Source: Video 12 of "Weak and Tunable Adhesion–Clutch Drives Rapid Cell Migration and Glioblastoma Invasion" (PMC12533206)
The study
The authors ask how migrating cells pass force from their internal actin filaments to the surroundings. They study mouse dendritic cells and patient-derived human glioblastoma cells (KNBTG-8), and test whether the protein shootin1b, a splicing variant of a neuronal linker between actin and adhesion molecules, plays a part.

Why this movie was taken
It belongs to the glioblastoma part. It shows the tip of a tumor microtube, a long protrusion at the front of the cell, in two cells on glass coated with poly-D-lysine and then laminin. Left: control RNAi. Right: shootin1b RNAi (knockdown). Both express HaloTag-actin labelled with the fluorescent TMR ligand, shown in grey/white; sparse labelling gives small speckles that can be followed to report actin filament movement. The RNAi vectors also carry EGFP to identify expressing cells; that channel is not shown. Fluorescence microscope, 100x objective, one image every 5 s according to the methods; no clock or scale bar is visible in the frames supplied.

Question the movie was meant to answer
How do actin speckles at the tip behave over time, and does this differ between control and shootin1b knockdown cells?

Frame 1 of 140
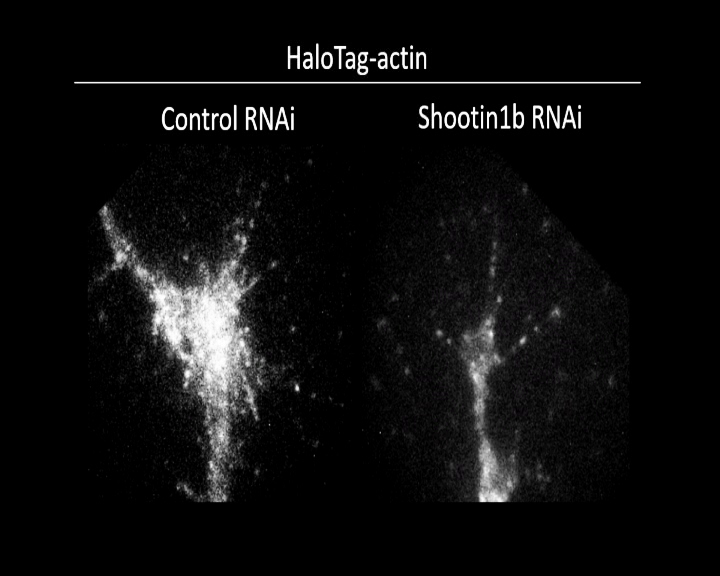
Each glioblastoma cell is probing the laminin with the tip of a tumor microtube, a protrusion that works much like a neuronal growth cone. In such tips, actin filaments generally assemble at the front edge, pushing the membrane forward, while polymerization pressure and myosin II drive the network rearward. Adhesion receptors grip the laminin, and "clutch" proteins couple them to the moving filaments, so that rearward flow becomes traction on the substrate. In neurons, shootin1 does this by linking actin, through cortactin, to the adhesion molecule L1. If shootin1b does the same here, its loss should let filaments slip, and actin speckles should run rearward faster.

At the start, the control microtube widens into a broad, actin-rich tip, with one long branch, several finer filopodium-like processes and short spikes along its flanks. The knockdown cell has a slender shaft ending in a small tip, from which thin processes extend, marked by rows of separate actin puncta. That smaller tip could reflect weaker adhesion, but with one cell per condition it may be ordinary variation, and the dimmer signal may only mean less labelled actin. Dense label in the control's centre merges the speckles, so flow should be easiest to read at its margins. One frame cannot yet show flow.

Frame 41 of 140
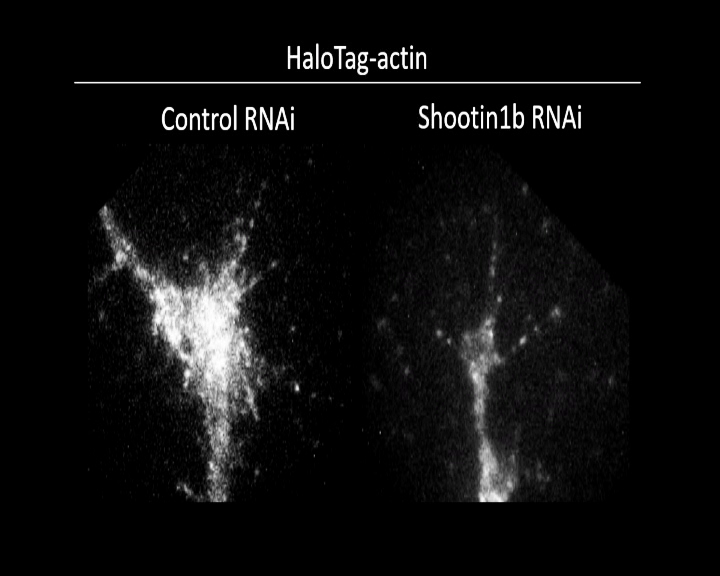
Neither microtube tip visibly changed over this interval. The control tip keeps its long branch, finer processes and flank spikes, while the knockdown tip keeps its thin processes, with their rows of actin puncta in the same places. No process extended or retracted, and no speckle moved rearward.

This stillness says nothing about the clutch. In control neuronal growth cones on laminin, filaments flow rearward at about 2 micrometres per minute (PMC6080949). If 40 video frames meant 40 exposures at 5 s each, over three minutes of flow and turnover should have rearranged the puncta in any active network, whether gripped or slipping. Because even the fine grain persists, this is almost certainly a single opening image held on screen, so little or no real time has passed. The fixed puncta are therefore not evidence that filaments are anchored in either cell, and the comparison of flow remains open.

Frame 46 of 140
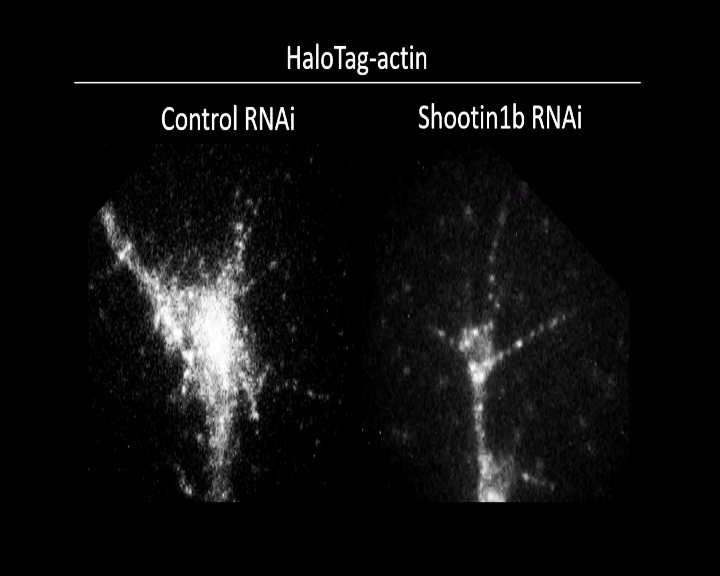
Actin is now flowing rearward in both microtube tips. In the knockdown's front process, a row of puncta shifts toward the core together, with its spacing roughly kept, and puncta in the lateral process drift toward the neck more slowly. In the control, puncta along a flank process and a short spike beside the shaft also edge inward, while the dense core and main branches persist. Speckles marking filaments that are pushed and pulled rearward from the tips would do this, although retraction of whole processes could add to it.

Actin also turns over. The control's side process on the long branch fades and the ragged margins of the tip thin. In the knockdown, the lateral process fills in with closely spaced puncta and joins the neck, the front edge condenses into bright spots, and a short beaded process becomes clearer near the shaft's base. Knockdown has evidently not stopped remodelling, and flow in both cells means that flow alone does not reveal a slipping clutch. Its speed is what matters.

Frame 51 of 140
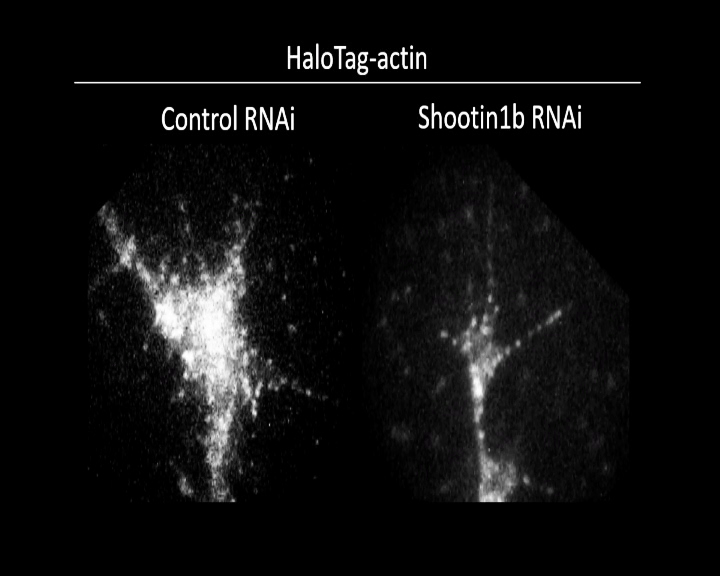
The knockdown tip keeps carrying actin rearward while it reorganizes. Puncta near the base of its front process and in its lateral process continue to creep toward the core, and bright puncta on the shaft move slowly away from the tip, as a network flowing back into the microtube would. The front process swings from a slant to nearly straight ahead and dims distally, while the condensed front edge opens into a fan of short beaded spikes, probably filopodial bundles forming or separating. Label gathers near the far end of the lateral process, so assembly or incorporation of labelled subunits accompanies the flow.

The control tip holds its main branches and core in place while puncta on one flank and in the spike beside the shaft edge inward. Actin condenses into a bright patch on the other flank, the base of the front branch thickens, and separate puncta appear ahead of the edge between the branches, suggesting local assembly. Flow in both cells, at broadly similar steps on screen, does not yet show slipping in the knockdown.

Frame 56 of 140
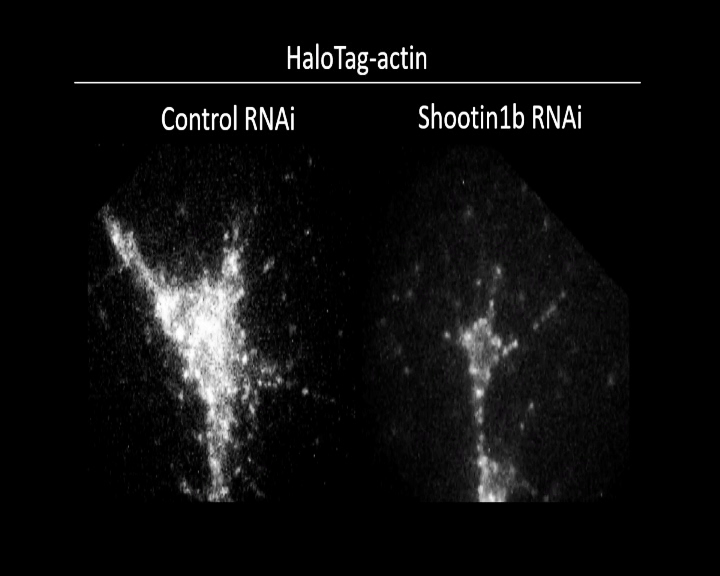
The knockdown tip condenses its actin into a more compact body while flow continues. Its fan of spikes merges into a rounded, speckled front, and puncta in the remaining beaded front process and on both lateral processes move toward the core. The long forward process dims from its far end, and the lateral process loses label midway, leaving a bright stub at its base. Filament disassembly, retraction or a lift out of focus could each explain the fading, and the gap suggests local loss of label rather than simple shortening. The bright actin at the neck breaks into separate puncta that keep drifting down the shaft, which supports rearward flow there.

The control tip also remodels: short spikes between its branches fade, and the front branch swells at its base, then narrows. Its long branch holds. The punctum far out on the flank process creeps steadily inward along with its neighbours, so it is probably riding on moving filaments rather than stuck to the laminin. Both cells flow, and slipping remains untested.

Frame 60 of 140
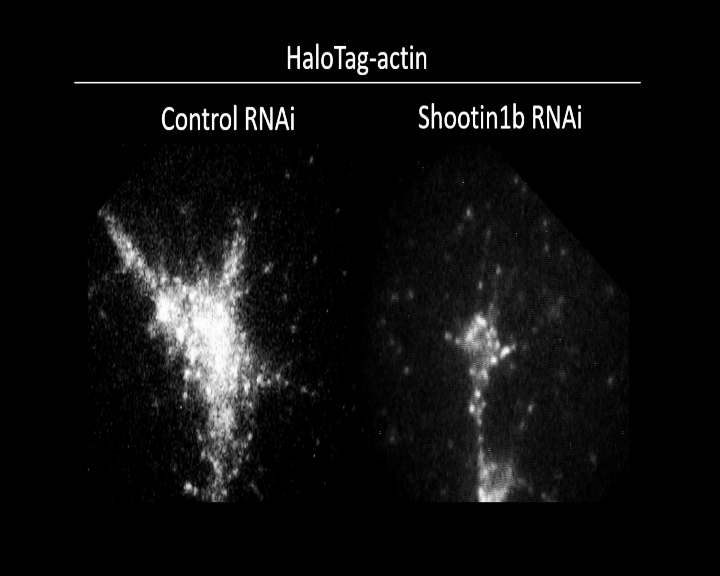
The knockdown tip goes on losing actin label from its outer processes while its core keeps a bright, speckled network. The detached far segment of the lateral process holds its position and then fades almost completely, whereas the stub at its base stays bright. Fading in place points to filament disassembly, bleaching of the few labelled subunits or a lift out of focus, rather than the segment being pulled inward. Puncta just ahead of the core and in the stub still edge inward, and those on the upper shaft drift away from the tip, so rearward flow continues on the filaments that remain labelled.

The control tip redistributes actin within a stable outline. Its front branch loses the swelling near its base and becomes a straighter, more evenly filled process, suggesting filaments spreading or bundling along it, while a punctum farther out runs toward the core. On the flank, two uneven rows of puncta resolve into one, and the far punctum keeps creeping inward as it dims. Both cells now give trackable speckles, and neither is plainly faster on screen.

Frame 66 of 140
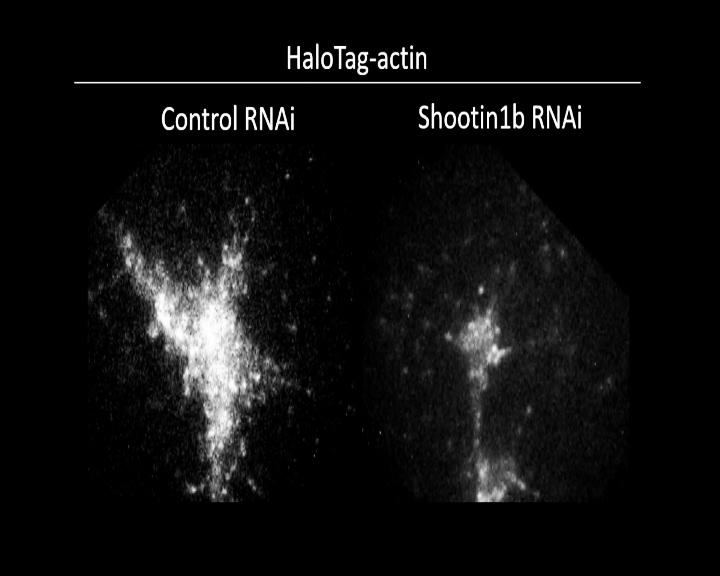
The control tip is thinning its actin network between the main branches: the sheet that bridged them loses label and leaves a V-shaped core, while the bright flank patch spreads into a band along one arm. The far end of the long branch dims, and the front branch breaks up into puncta with a cluster partway along it. Individual puncta in the front branch, between the branches and on the flank run toward the core, so rearward flow contributes to this clearing, together with turnover. A small actin-rich bud on the opposite flank appears and then stays put, so that margin may be locally anchored.

In the knockdown, the compact core persists while puncta ahead of it and in the lateral stub move inward. The upper shaft loses its large puncta and a beaded process near its base sharpens. The lateral process briefly reappears as a faint line, then dims again. My earlier emphasis on filament disassembly or bleaching there therefore looks too strong; changing focus or sparse relabelling fits better. Both cells show flow, so slipping is still untested.

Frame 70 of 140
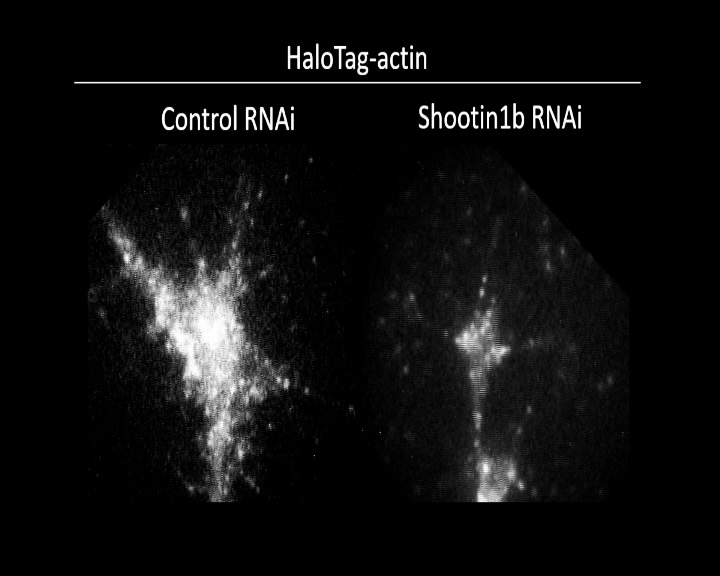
The control tip is shifting actin into its long branch and flank while its front branch thins. The long branch regains label toward its far end, so my earlier description of dimming there was short-lived. The front branch first fills evenly, then narrows to a fine row of puncta that move toward the core one behind another, as speckles on a flowing bundle would. Along the flank, bright actin spreads from the arm toward the shaft, through flow or local assembly. On the opposite flank process, puncta also edge inward instead of holding their places, which argues against label stuck to the laminin.

The knockdown core contracts or loses label, turning from rounded to angular. Its front process reappears as a beaded line ahead of the core, whose puncta drift toward it, while a thin process on the opposite side from the earlier lateral one appears and fades again. Such brief processes suggest active filopodia, or focus changes. Both cells carry speckles rearward, and nothing here shows the knockdown slipping faster.

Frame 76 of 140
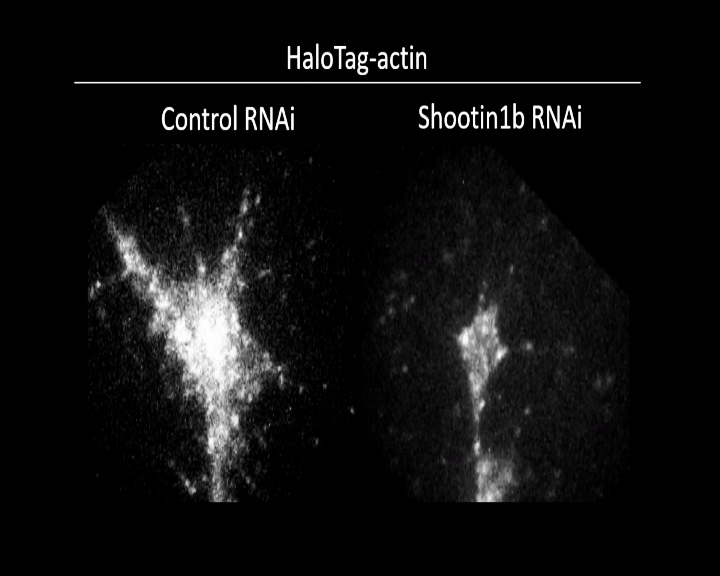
The control tip is rebuilding actin in its front branch, which fills from a faint row of puncta into a thicker process labelled almost to its end. Puncta continue to run down it toward the core while label reappears farther out, so new filaments are probably assembling near the tip as older ones flow back. A thin side process on the long branch also regains a beaded outline. The short spike between the branches persists, although puncta on it move inward, as expected if a process keeps its length while its filaments treadmill. The bright flank spur near the shaft mostly disperses without a clear run rearward; local turnover fits better there.

The knockdown core fills with actin and lengthens into a kite shape that tapers into the neck, reversing its earlier contraction or loss of label. Its front process dims while its puncta creep into the core, and the thin lateral process returns with a bright punctum that moves slowly inward. Both tips combine rearward flow with assembly and turnover, and neither moves plainly faster on screen.

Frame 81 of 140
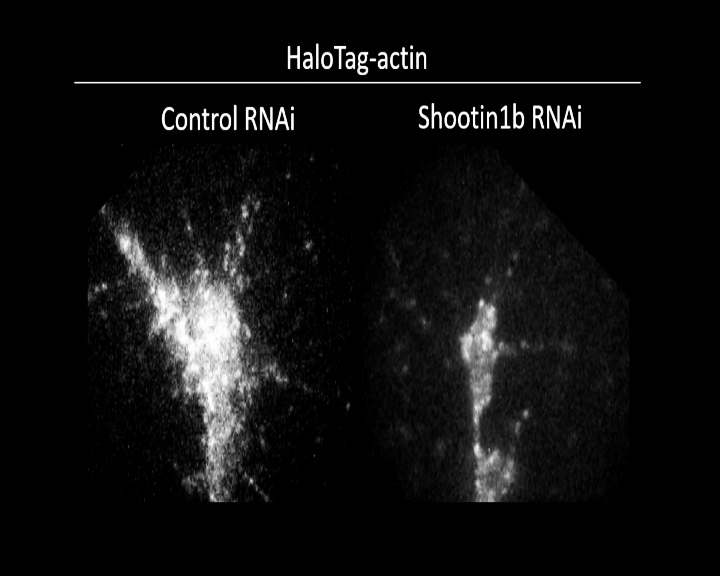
The knockdown tip is narrowing its actin core while keeping thin processes out on the laminin. The kite shape loses its pointed corners and becomes a slender body with a knobbed front, probably through contraction or turnover of its marginal network. The thin lateral process fills into a faint, nearly continuous line whose near punctum edges inward, and puncta just ahead of the core sink into it. A beaded process near the shaft's base carries a bright punctum that creeps slowly toward its base. These steady inward shifts fit rearward flow on filaments inside processes that persist, not filaments held at fixed sites. The front process brightens as a beaded line, then fades again.

The control tip loses most of the actin sheet beside its flank process, leaving a sparse beaded line whose puncta move inward, while the long branch becomes smoother and more compact, perhaps by bundling. Its front branch resolves into two rows of puncta flowing toward the core, so the thicker labelling I described was short-lived. Flow is evident in both cells, and turnover explains the gains and losses around it.

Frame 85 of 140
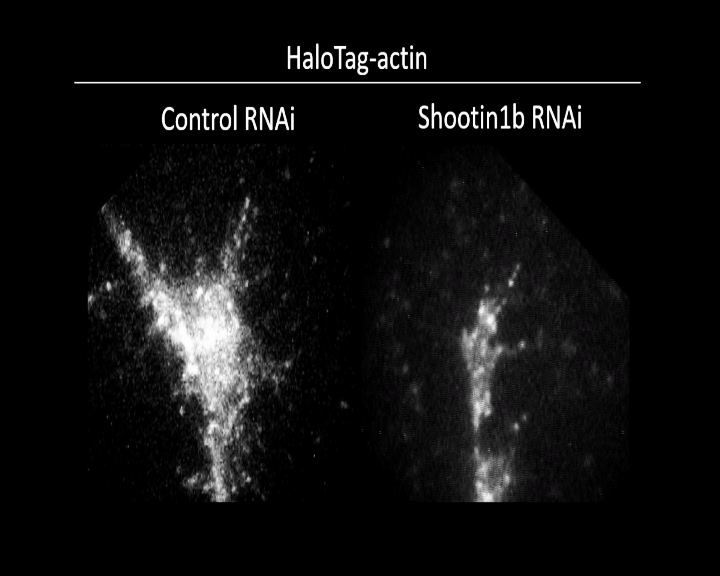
The knockdown tip keeps its front process active while its core loses actin. Label briefly concentrates at the front of the core, which joins the beaded process ahead of it, then spreads thin and leaves a ragged, slender body. Puncta in the front process move closer to the core with their spacing roughly preserved, continuing the rearward flow on a shared bundle. The lateral process loses its far label, and its near punctum creeps inward only slightly, so flow differs between processes.

The control tip also turns actin over within a stable outline. Its front branch gathers from two rows into a narrower one, with puncta still running inward, and a curved side process beyond the long branch carries puncta toward the tip at a similar pace on screen. The flank process loses its beaded line, and the shaft narrows. The long branch breaks into separate puncta, so the bundling I suggested was short-lived or only apparent. Its distal bright patch barely moves, compatible with gripped filaments but not proof of them. Neither cell is plainly faster.

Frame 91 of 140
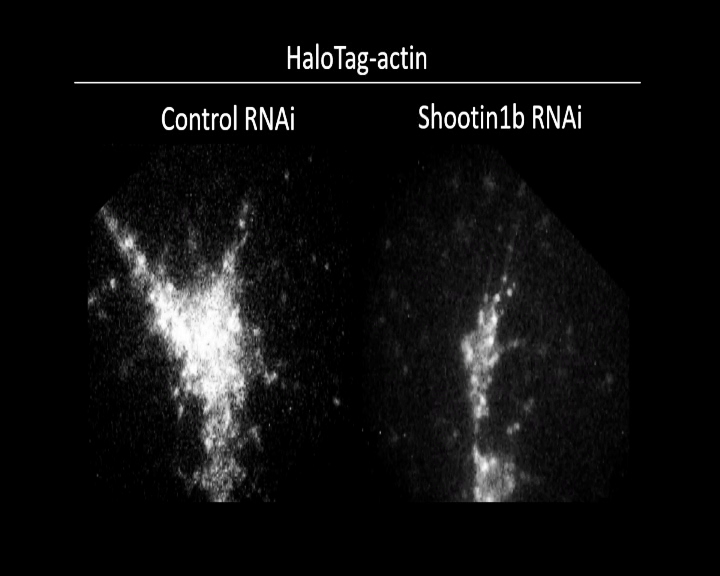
The knockdown tip again carries actin rearward in its front process. The leading puncta sit closer to the core, while a faint line of actin becomes visible ahead of them. If that line is the same process, it has not simply shortened, so flow along the bundle explains the shift better than retraction. Much of the shift comes in one abrupt step early in the interval, when the lateral punctum also jumps inward, so more real time probably passed there. That step should not be read as a burst of fast slipping. The lateral process dims, though its near punctum can still be seen closer to the core.

The control tip gathers actin into a fuller core and broader neck. A flank process fills toward its end, then thins, and its remaining punctum moves inward, as does another far out on that flank. The punctum on the opposite process creeps more slowly. The front branch becomes a single beaded process with puncta still running inward. Both cells therefore show rearward flow, and this interval gives no contrast of stationary with moving speckles.

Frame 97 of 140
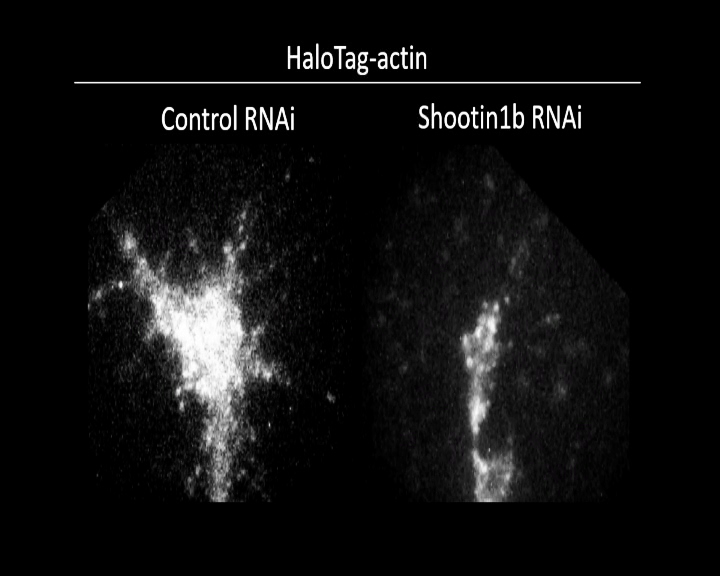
The control tip carries labelled actin slowly inward along one flank process. The punctum at that process's inner end creeps toward the long branch in small steps in one direction, while a faint curved line of label persists behind it. Rearward flow along a filament bundle would do this, though filaments lengthening at that end or the whole process shifting could also. Puncta in the front branch run inward as well. Flow is not uniform, because the bright patch far out on the long branch stays put while the end beyond it dims, and the opposite flank gains a fuller, speckled spur.

In the knockdown, the small punctum just ahead of the core and the fainter one beyond it also edge rearward, with a faint streak of actin still ahead of them, which supports flow. The lateral and basal processes lose label, and actin condenses at the neck, perhaps by contraction or turnover. Neither shift is plainly faster, so slipping remains unproven.

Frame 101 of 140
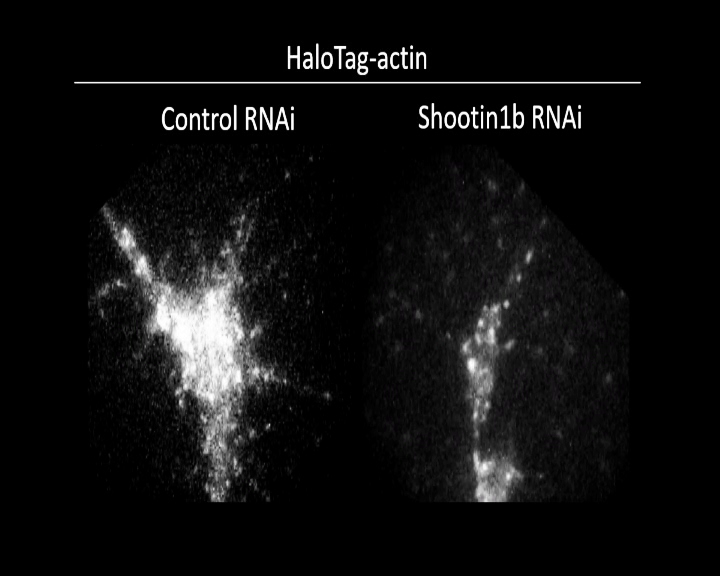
The control tip is strengthening its long branch: actin fills it into a compact, nearly continuous process reaching farther out, and brightens where it joins the core, as expected if filaments assemble and bundle there. Its front branch meanwhile loses the bright puncta at its base and thins to two faint rows. The flank spur also thins into a beaded line aimed at an outer punctum that is itself creeping inward, so a long, poorly labelled process was probably present there all along. On the opposite flank, the inner punctum dims but keeps moving toward the long branch, which supports my reading of steady inward flow.

The knockdown's front process regains sharp puncta well ahead of the core. They appear abruptly instead of travelling there, favouring new assembly, labelled-subunit incorporation or a return to focus. The small punctum beside the core keeps moving inward. A lateral process appears briefly, leaving a stub, while the condensed neck actin breaks into puncta, so its condensation was transient. Both cells now offer speckle runs many frames long, and their steps on screen are of similar size.

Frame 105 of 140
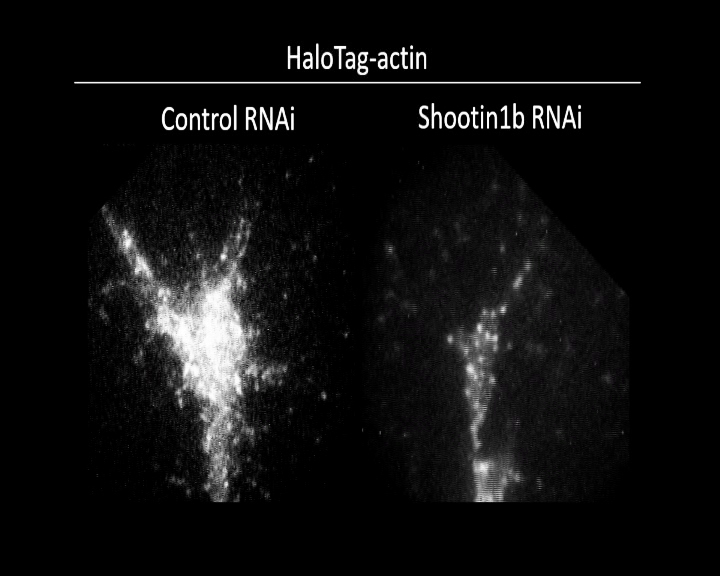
The knockdown tip shows rearward actin flow clearly along its front process. The three leading puncta creep toward the core together, in small steps in one direction and with roughly preserved spacing, as speckles on a shared bundle moving inward would. Retraction of the whole process could look the same. Flow is again not uniform: on one flank, a punctum appears at the end of a short process and then moves little, while the core beside it thins.

The control tip loses actin from its long branch, especially where it joins the core, so the strengthening I described was short-lived. The branch's inner bright patch stays put and the outer one edges inward only slightly. The front branch resolves into two beaded lines, probably separate filament bundles, and their puncta flow inward, including a bright one near the base. The outer flank punctum also keeps creeping toward the core.

The knockdown's leading puncta briefly move a little faster on screen than most control ones, but a few puncta over so few exposures, without a scale, cannot establish a weakened clutch.

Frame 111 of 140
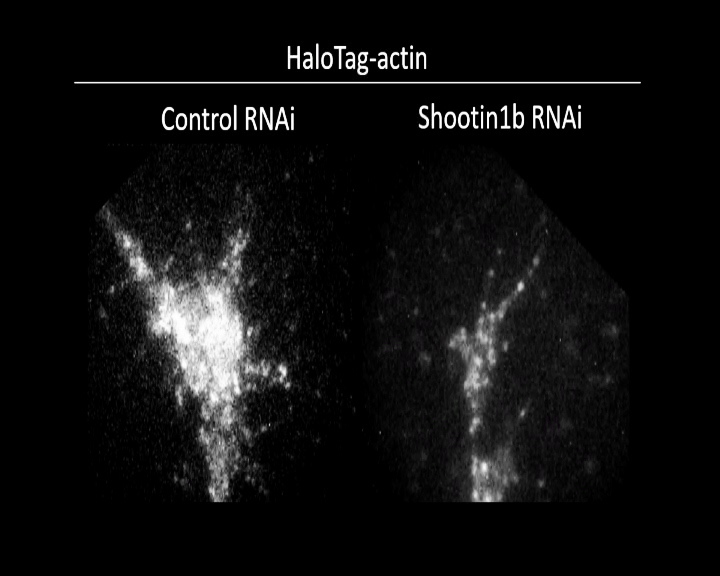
The knockdown tip is keeping its front process extended while actin along it flows and turns over. The two leading puncta run together into one bright spot that edges slightly toward the core, more slowly than just before, while a punctum nearer the core continues inward. A faint line of actin becomes visible ahead, and label fills in toward the core, so a longer bundle was probably there or is now polymerizing at its end. That argues against whole-process retraction. The flank process's single end punctum gives way to a small cluster, and the thin shaft below the core loses much of its continuous label, leaving isolated puncta.

The control tip builds up actin in one flank process, whose puncta sharpen and brighten at its outer end without a clear inward run, as local assembly or label incorporation would do. Farther out on that flank, a separate punctum continues inward. The front branch narrows and dims distally, although puncta near its base still move inward, while the long branch stays put. Fast and slow speckles occur in both cells, so this interval gives no support for faster slipping in the knockdown.

